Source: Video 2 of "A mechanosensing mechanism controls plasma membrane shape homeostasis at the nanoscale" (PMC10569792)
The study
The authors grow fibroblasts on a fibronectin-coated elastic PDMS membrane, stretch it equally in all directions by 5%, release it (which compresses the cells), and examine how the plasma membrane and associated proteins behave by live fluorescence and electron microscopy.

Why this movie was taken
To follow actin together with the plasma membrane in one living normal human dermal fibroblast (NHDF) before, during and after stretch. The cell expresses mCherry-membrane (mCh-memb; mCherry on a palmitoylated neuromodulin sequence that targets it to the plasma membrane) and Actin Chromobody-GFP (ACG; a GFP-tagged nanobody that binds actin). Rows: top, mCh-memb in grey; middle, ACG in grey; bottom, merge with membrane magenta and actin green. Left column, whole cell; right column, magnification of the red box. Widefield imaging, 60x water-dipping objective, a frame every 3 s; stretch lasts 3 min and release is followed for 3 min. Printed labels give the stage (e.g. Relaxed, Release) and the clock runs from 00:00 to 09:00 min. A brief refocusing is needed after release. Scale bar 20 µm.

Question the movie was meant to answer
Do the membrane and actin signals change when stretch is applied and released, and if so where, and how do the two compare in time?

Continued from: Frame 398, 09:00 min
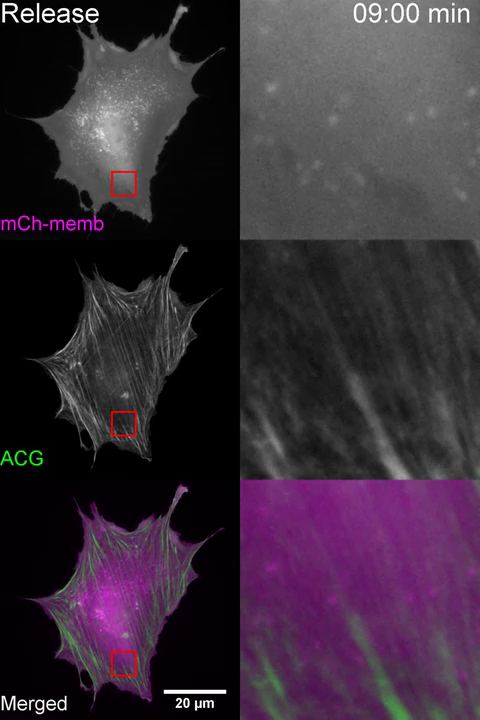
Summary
The fibroblast's stress fibres and adhesions carry tension while its plasma membrane, which tolerates little area strain, must gain or store area as the footprint changes. At rest (00:00–02:00) it kept bright membrane folds and veils beyond its actin arcs, with sparse, mostly actin-free mCh-memb puncta. Under stretch (03:00–05:00) the actin network extended about 5% each way, but the outline gained only 1–3% in area as the marginal folds largely disappeared, probably the visible part of its reserve.

On release (06:00) the footprint fell about 9% and clear mCh-memb puncta in the magnified region rose from about 20 to 60, probably buds of surplus membrane like those known in other fibroblasts (PMC4490354). Actin Chromobody reached nearly half of the remaining puncta by 06:09–06:12. Most of the excess puncta were gone by 06:21, and the clearest matched one faded in both markers between 06:27 and about 06:45. Meanwhile a scalloped membrane fringe spread from the edge, restoring the resting footprint by about 07:00; it persisted to 09:00.

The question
Largely answered for this cell. Stretch changes the membrane at the margins, where bright folds are lost; it gives no convincing change in puncta, because the even membrane at 03:00 was poor focus. Release changes the membrane in two places: puncta across the cell outside its centre, and a fringe around the perimeter. Actin follows at both. At puncta, matches are no commoner than chance at 06:00, rise to 44–48% at 06:09–06:12 (16–19% by chance), and return to chance by about 06:18–06:21. The largest punctum gained actin by 06:06, but a few sites already had it at 06:00, so the delay is 0–6 s or slightly more. At the fringe, membrane is half filled in by about 06:10 and actin only by about 06:30. The gap between recoil and the first focused frame, 3 s sampling and widefield blur leave the exact delay uncertain.

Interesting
1. The cell's edge appears to exchange area with its surface: folds lost under stretch, a fringe gained after release as puncta clear. I am confident that it spreads, since the footprint rose 7% in a minute, and another stretched NHDF of this study spread about 4%. An Arp2/3-inhibited fibroblast of another type spread only about 1% and kept bright puncta at 06:42, but cell type differs. Edge kymographs with and without inhibition in the same cells, and membrane-tension measurements, would test this.

2. The bright actin body deeper in the cell grew under stretch from about 1.4 to 5 µm², peaked near 7 µm² at 07:10–07:30 and returned to about 1.5 µm² by 09:00. It could be actin around an internal compartment responding to load. The change is clear, its link to stretch weak, since this is one body in one cell. Unstretched controls, confocal stacks and endosomal markers would help.

3. Actin and membrane do not leave the puncta in one fixed order: the largest punctum lost both together, one small punctum lost actin first, and the bright one near the thick bundles kept a membrane remnant after its actin had gone. This could mean more than one clearance route, flattening or uptake. I have low to moderate confidence, since faint actin may be missed. TIRF with an extracellular quenchable membrane label would separate flattening from internalization.

